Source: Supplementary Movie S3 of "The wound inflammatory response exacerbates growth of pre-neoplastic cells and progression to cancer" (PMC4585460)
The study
The authors express oncogenic human RasG12V, tagged with eGFP, in certain skin cells of translucent zebrafish larvae, wound the flank with a laser, and test how the wound inflammatory response relates to nearby pre-neoplastic cells.

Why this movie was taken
It is the wounded, Ras-positive case, to be compared with an unwounded Ras-positive larva and a wounded sibling without Ras cells. The larva is 5 days post-fertilisation, anaesthetised and mounted on its side in agarose. Green: RasG12V-positive pre-neoplastic mucus-secreting (goblet) cells, in clones. Red: LysC:dsRed-labelled neutrophils. The caption says a laser wound was made just above the cloaca 90 min before imaging; the wound is not marked in the frames. Single-panel confocal movie, 63x glycerol lens, 28°C, recorded at 1 or 2 frames per min (which one is not stated). About 102 distinct frames; many file frames are repeats. No clock or scale bar is printed.

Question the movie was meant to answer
How do the number, position and movement of neutrophils change over time after a wound in a flank that carries pre-neoplastic cells, and how do they behave relative to those cells?

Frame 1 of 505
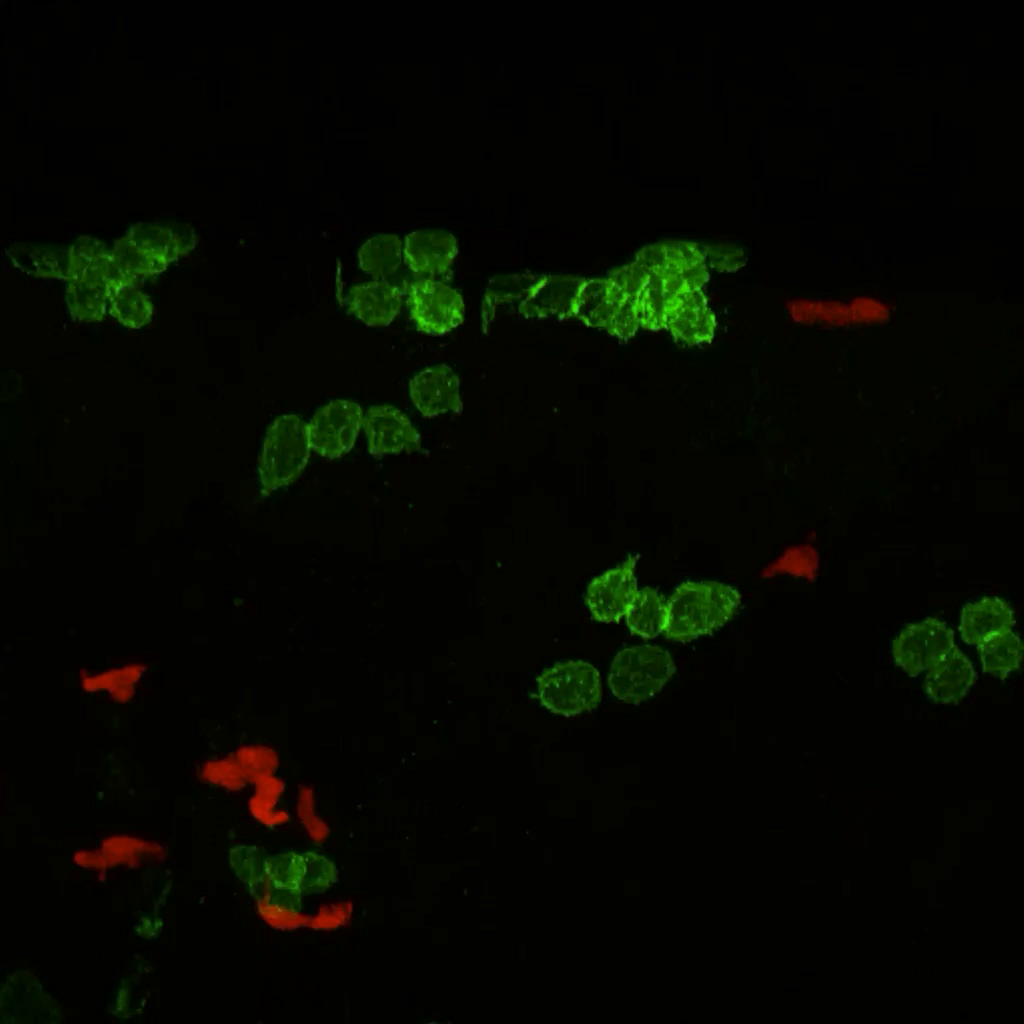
The flank skin of this larva carries clones of goblet cells driven by RasG12V, a Ras locked in its active state, so growth signalling runs without an outside cue. The eGFP-tagged oncoprotein is strongest at the cell rim, as expected for membrane-anchored Ras, and outlines rounded cells in groups of about four to ten. Some bear short spikes or a tapered protrusion rather than the smooth outline of a settled epithelial cell.

Neutrophils are the patrolling arm of this system. In other zebrafish wounds, hydrogen peroxide, chemokines and lipid signals from damaged tissue draw them in within minutes to hours, and they later disperse. Ras-transformed goblet cells also attract them, through hydrogen peroxide as well (PMC3001901), so here two sources of the same kind of attraction may compete.

By about 90 min after wounding, recruitment is probably already under way. About eight LysC:dsRed neutrophils are present, and most lie around one small clone, with one stretched along its edge. Two others lie apart, and the other clones have no neutrophil touching them. Their elongated, lobed shapes suggest crawling, though one frame cannot show movement. The gathering probably lies near the unmarked wound, but attraction to that clone could also explain it; whether neutrophils leave it for other clones should help separate these.

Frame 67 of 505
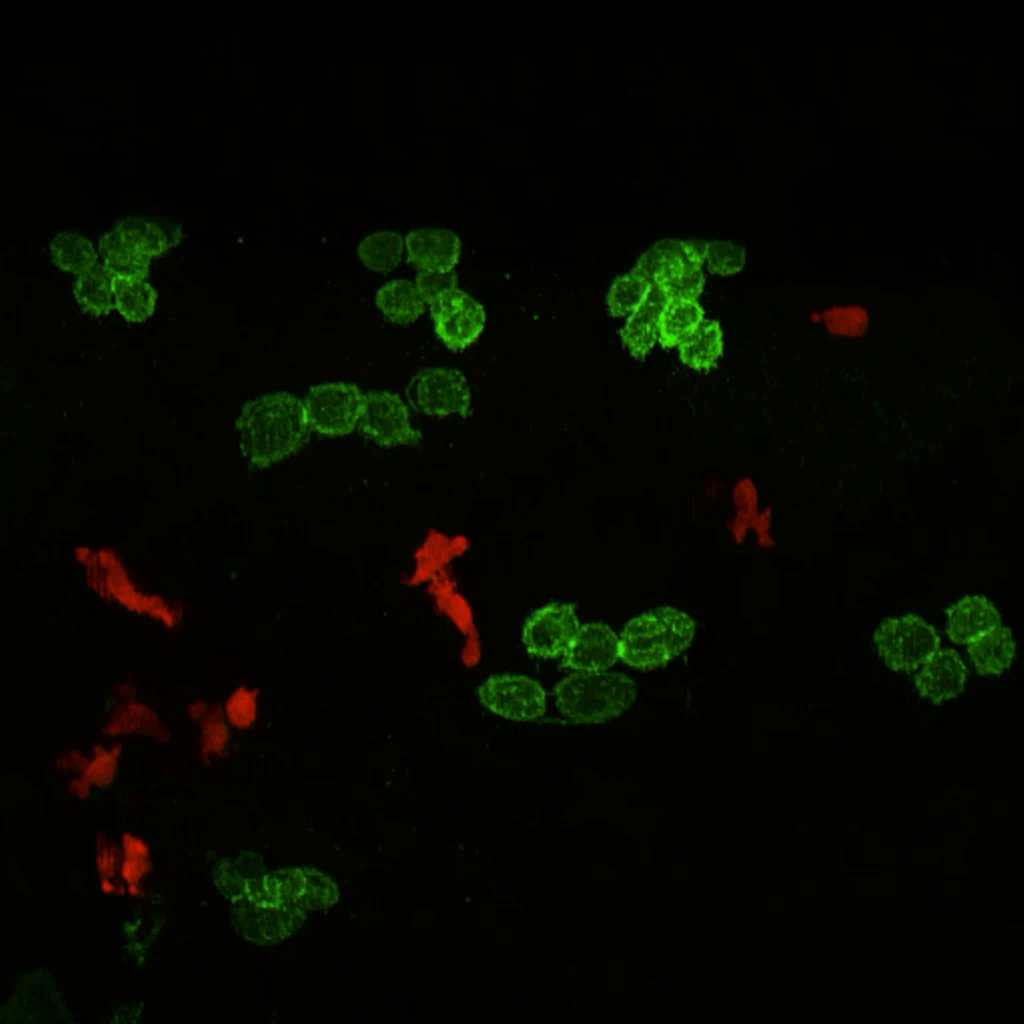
The neutrophils are now patrolling rather than staying at one target. Those at the edge of the small clone are gone early in the interval, another touches that clone briefly and moves on, and by the end none is in contact with it. This weakens the idea that this clone alone holds them. Several remain in a loose group beside it, probably nearer the wound, which suggests a local cue still retains them. Their number dips to six or seven, then reaches about ten as cells come in across the nearby edges while others leave, so there is exchange with surrounding skin and slight net recruitment.

Two elongated neutrophils have reached the central clone's neighbourhood; one touches its outermost cell, the one nearest the loose group, and then moves away. Such brief contact fits either Ras-cell attraction or random searching. The two distant neutrophils change shape but travel little.

The central clone shifts about one cell width toward the neutrophil-rich area, more than other clones, perhaps through skin deformation. Much of the tapering I noted in the uppermost clones was probably scan distortion, since those cells soon appear round.

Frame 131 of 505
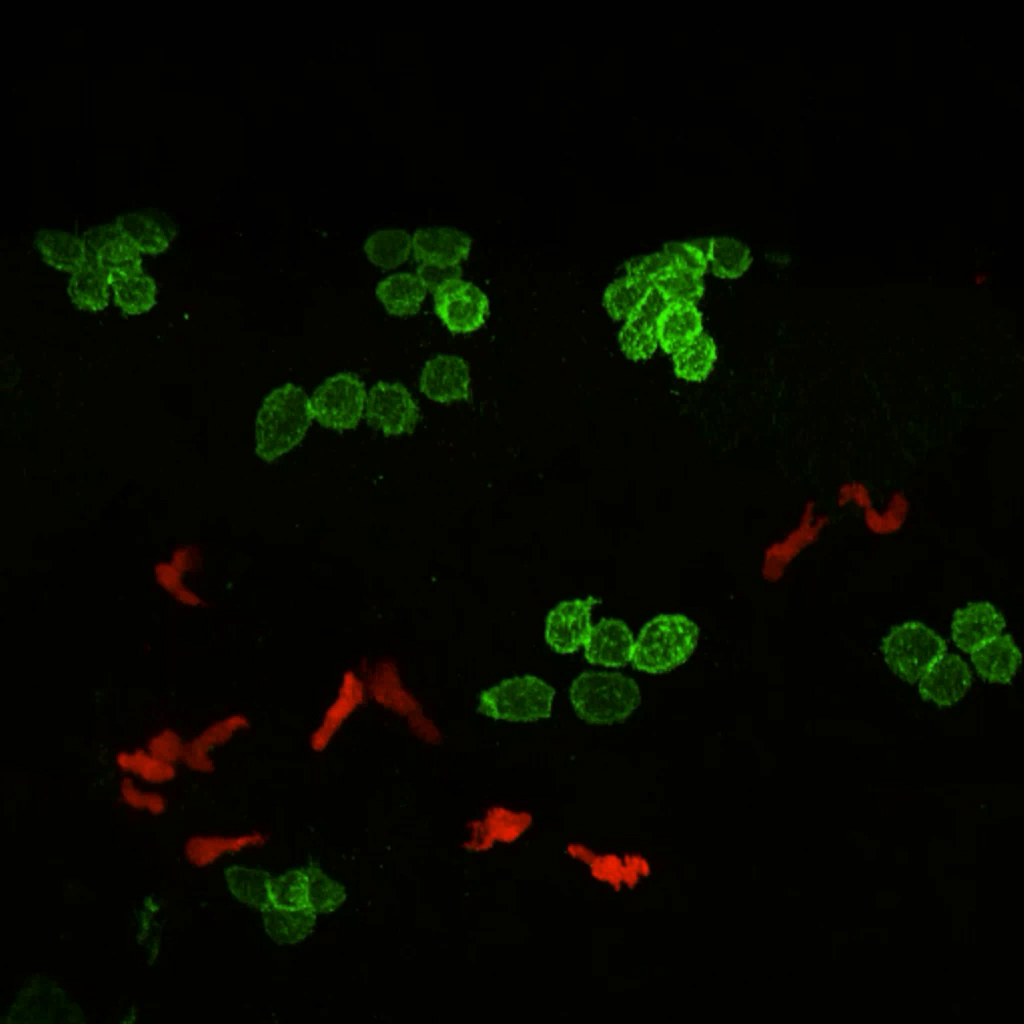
The neutrophils now visit four clones in turn. Over roughly 6 to 13 minutes, depending on the recording rate, the small clone, the distant four-cell clone, the central clone and the chain-like clone all receive them. One neutrophil enters beside the four-cell clone, lies across two of its cells, then moves on and appears to be the one that reaches the central clone's upper row within a few minutes. At the central clone another curls around the outermost goblet cell, later ones overlie the inner cells, and one stretches away from the far edge. At the small clone, neutrophils sit first on the upper and then on the lower cells. By the end none is touching a clone.

Curling around a cell's margin suggests true surface contact rather than crossing at another depth. In other Ras larvae, leukocytes likewise pause at a clone for minutes and then move to another (PMC3001901). A short-range cue from Ras cells could prompt such visits, but random search cannot yet be excluded. The Ras cells persist, with no visible engulfment.

Neutrophil numbers rise modestly, to about 12, so recruitment or wandering from surrounding tissue continues. The loose group beside the small clone persists, consistent with a nearby wound cue. The upper distant neutrophil, previously almost stationary, now migrates toward the other.

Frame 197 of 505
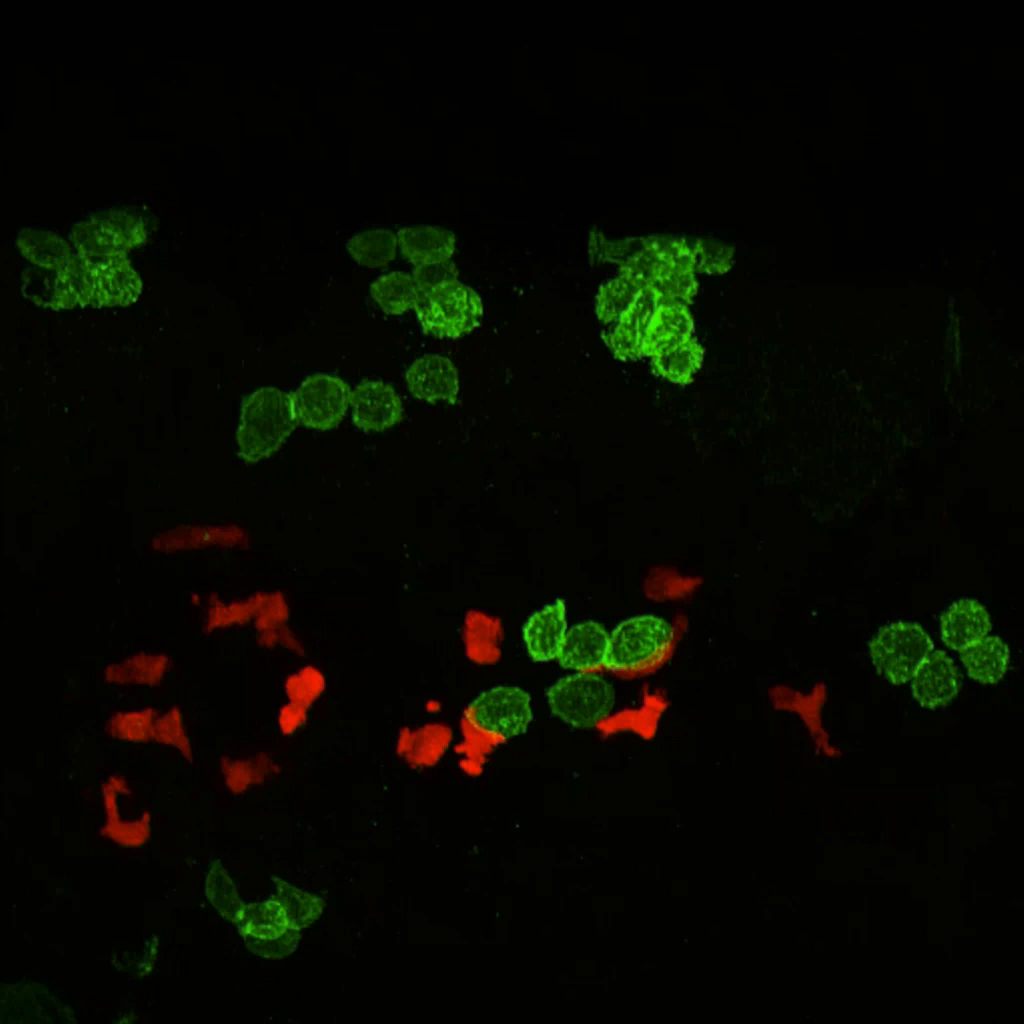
The neutrophils now concentrate on the central clone, turning passing visits into a sustained engagement. Early in the interval one touches the chain-like clone and leaves. Several then approach the central clone from the loose group, and its outermost goblet cell has neutrophils beside or over it through the second half. By the end one cups that cell, another lies as a crescent along the largest cell's rim, and a third presses against the lower cell. The distant neutrophils also move in toward this clone.

Convergence from both sides favours a cue local to this clone over random search. Ras cells may release it, perhaps amplified by arriving neutrophils, as in swarming elsewhere. A wound cue could still guide the distant cells, since the loose group lies beyond the clone on their path.

The small clone, touched once and then left alone, changes shape: two of its goblet cells swing apart and taper to points facing the neutrophil-rich skin, so the compact clone opens into a V. Ras cells elsewhere extend protrusions toward leukocytes (PMC3001901), but wound-related pulling on the skin would also stretch them.

Neutrophils number about 15, some having entered from the edges, so recruitment continues. The visited goblet cells remain intact, with no clear engulfment; overlap alone could reflect different depths.

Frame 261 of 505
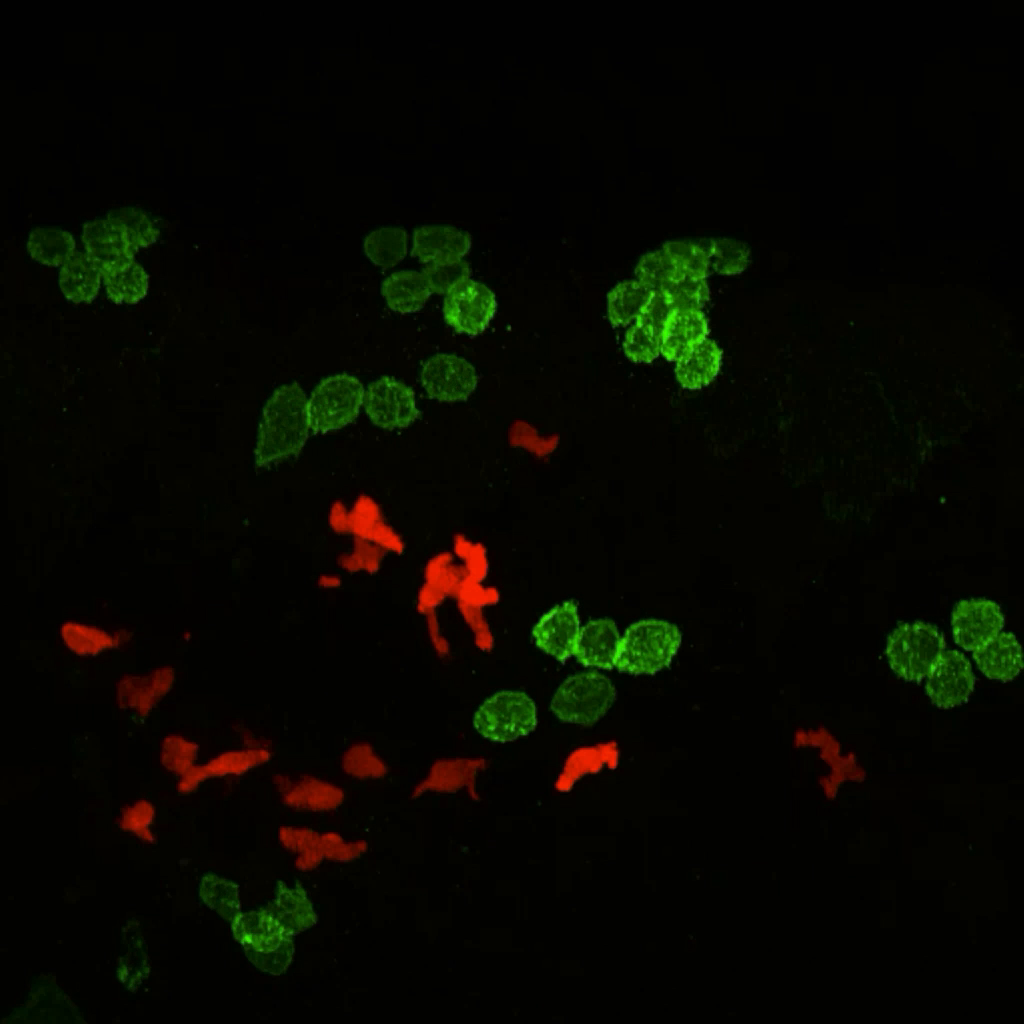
The neutrophils turn over at the central clone instead of settling there, so I should correct my last note: what I called sustained engagement is better read as a relay of short visits. Over roughly 6 to 13 minutes, neutrophils lie on the upper and lower goblet cells, then others press against or overlie the outermost cell, and later one pushes a thin process between neighbouring cells. By the end none is in contact. A cue from the Ras cells is probably enough to prompt probing but not to hold a neutrophil, although a changing wound signal could also redirect them.

A neutrophil entering from beyond the four-cell clone briefly overlaps its near cell, a second visit there, and dim neutrophils cross the small clone once, after which its tapered cells shorten. Others enter and leave elsewhere, so numbers rise to about 19 and end near 16, suggesting exchange with surrounding tissue.

In the skin between the central and chain-like clones, a dim LysC:dsRed streak leaves a small rounded body that then stays put, probably a shed neutrophil fragment. By the end several neutrophils are clumped beside that body and just outside the central clone. In other zebrafish wounds, swarms form around a pioneer neutrophil that sheds fragments (PMC8298094), so mutual attraction is a plausible cause. The goblet cells they visited stay intact, with no clear engulfment.

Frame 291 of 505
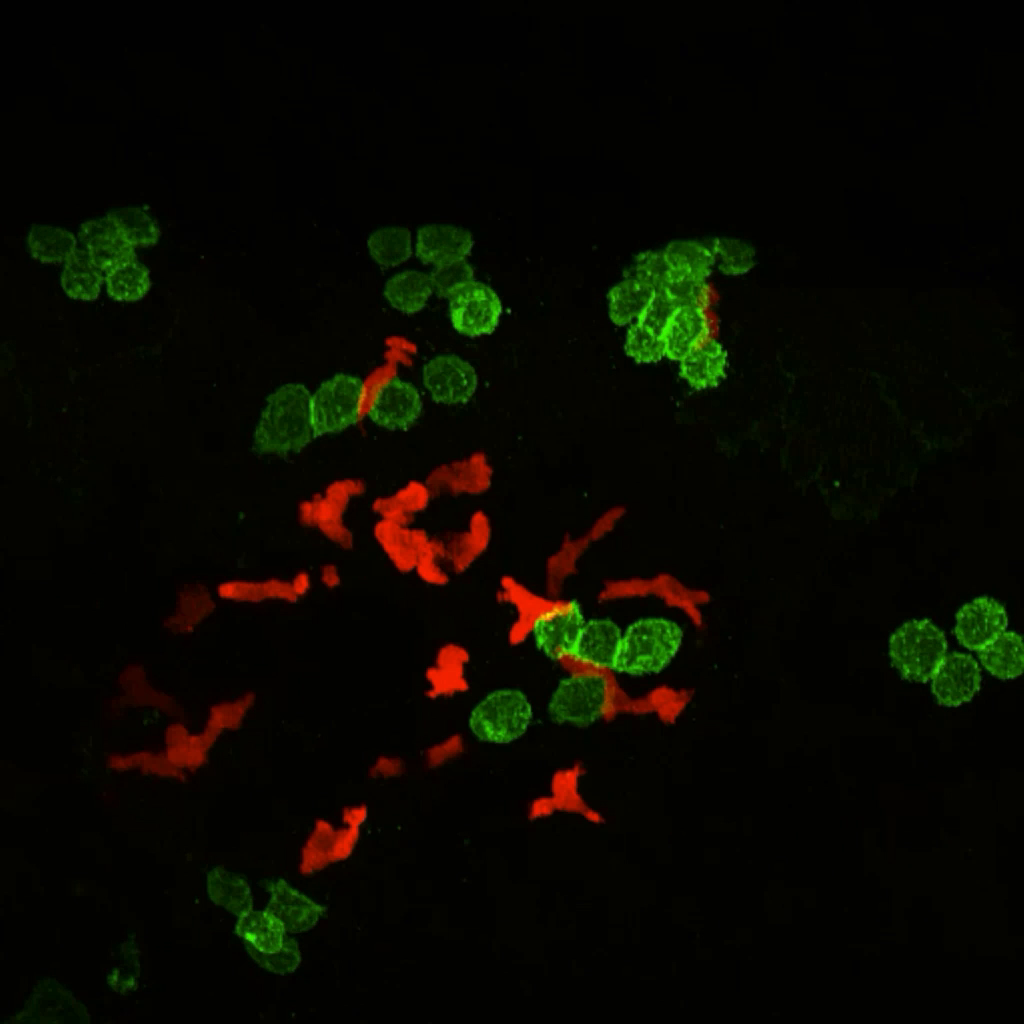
The wound response is drawing in neutrophils from outside while those already present spread among more clones. Over roughly 3 to 6 minutes their number rises from about 16 to 18 or 20. One entering from beyond the large upper clone appears to head almost directly toward the central clone; another stretches in past the distant four-cell clone without visiting it. Such straight, selective approaches suggest a guiding gradient, from the wound, the central clone or cells already gathered there.

The central clone's relay of visits continues: neutrophils probe its upper row, its lower cell and the margin of its outermost cell in turn, and by the end one cups the first cell of the upper row while another extends along the row's underside and past the lower cell. One neutrophil briefly presses on the small clone, one wedges between neighbours in the chain-like clone, and another, apparently from near the clump, lies along the large upper clone, a first visit in these notes. Leaving the main gathering for other clones supports a Ras-cell cue, though random search remains possible. The clump keeps reshuffling, and the goblet cells stay intact.

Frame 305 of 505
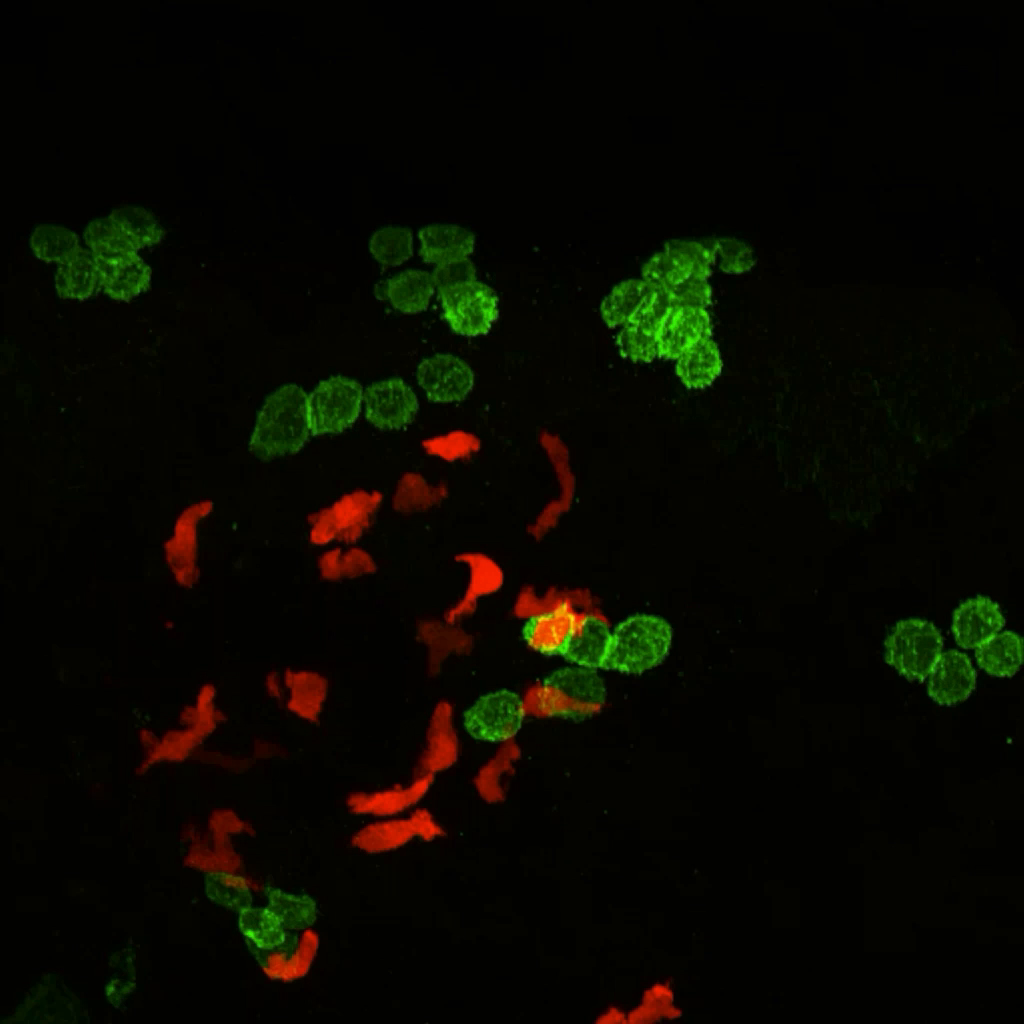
The neutrophils are letting go of some clones and taking up others within about 1.5 to 3 minutes, so their contacts with the Ras cells are quick to make and quick to break. Two lie along the underside of the chain-like clone, then leave it; the one on the large upper clone slides around its edge and is gone. Meanwhile two reach the small clone, and by the end one overlaps an upper cell and another curves around its lower cells.

The first cell of the central clone's upper row stays occupied throughout, finally with a neutrophil spread across it, while contacts on its neighbours, including the outermost cell, come and go. That cell may present a stronger local cue, or may simply lie nearest the neutrophil traffic. Its rim signal persists, so overlap is likelier than engulfment.

The clump near the central clone loosens, which argues against a stable swarm. Neutrophils number about 20, with one entering from the far edge, so the high count is being maintained.

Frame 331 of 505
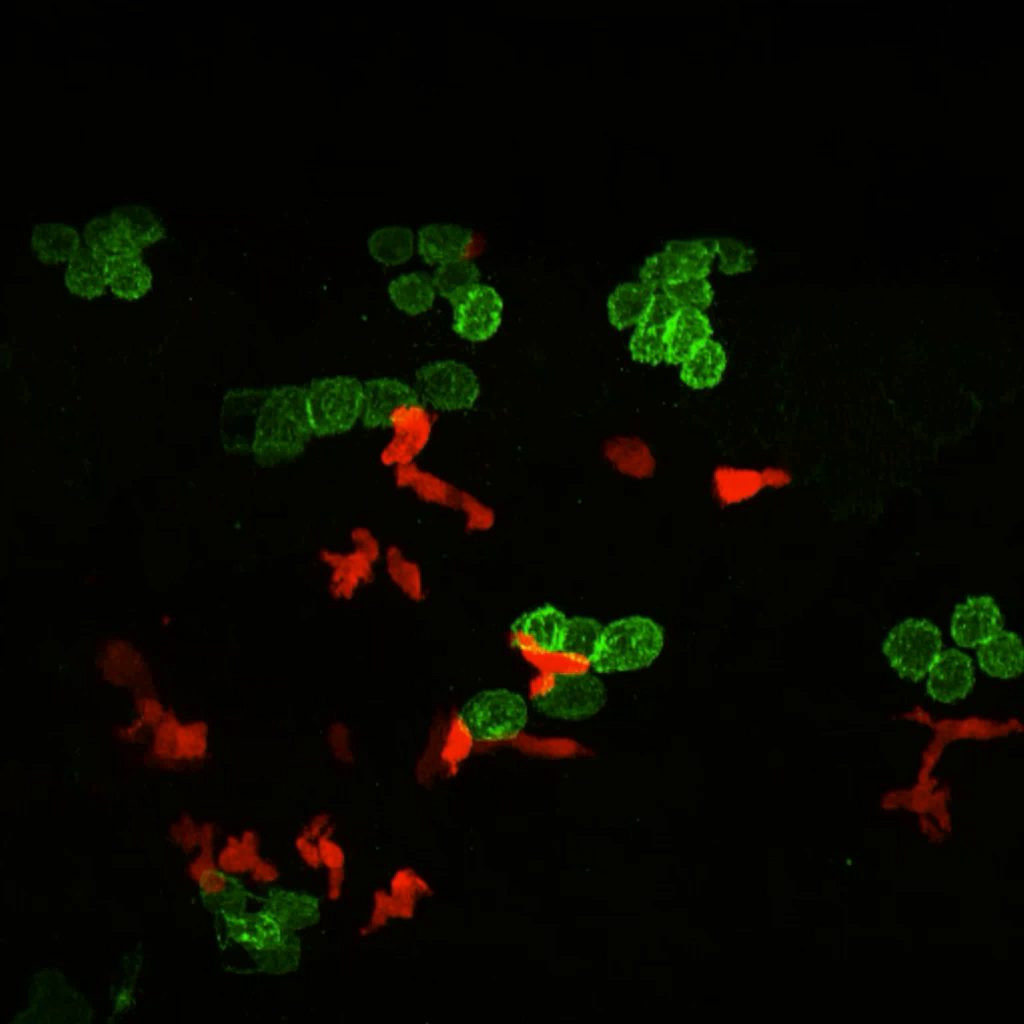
The neutrophils are spreading outward and moving between Ras clones. Over roughly 2.5 to 5 minutes, one probes the large upper clone; what appears to be the same cell then reaches the middle upper clone, threads between its goblet cells and starts to leave at the far side, the first visit there in these notes. Another presses against the third cell of the chain-like clone by the end. Two others stretch across to the distant four-cell clone but stop just short of it, and another pair moves into the open skin beneath the large upper clone. The total stays at about 18 to 20, so this is mainly redistribution. Fading retention near the wound is probably part of it, with Ras-cell cues or random search supplying the detours.

At the central clone, neutrophils leave the first upper cell, cup the outermost cell, then wedge between the two rows. This weakens my suggestion that the first upper cell is specially attractive, and its intact rim once uncovered argues against engulfment. Neutrophils also work through the small clone and mostly withdraw to its edge. The faint extra outlines on clones at the end probably reflect tissue movement during scanning.

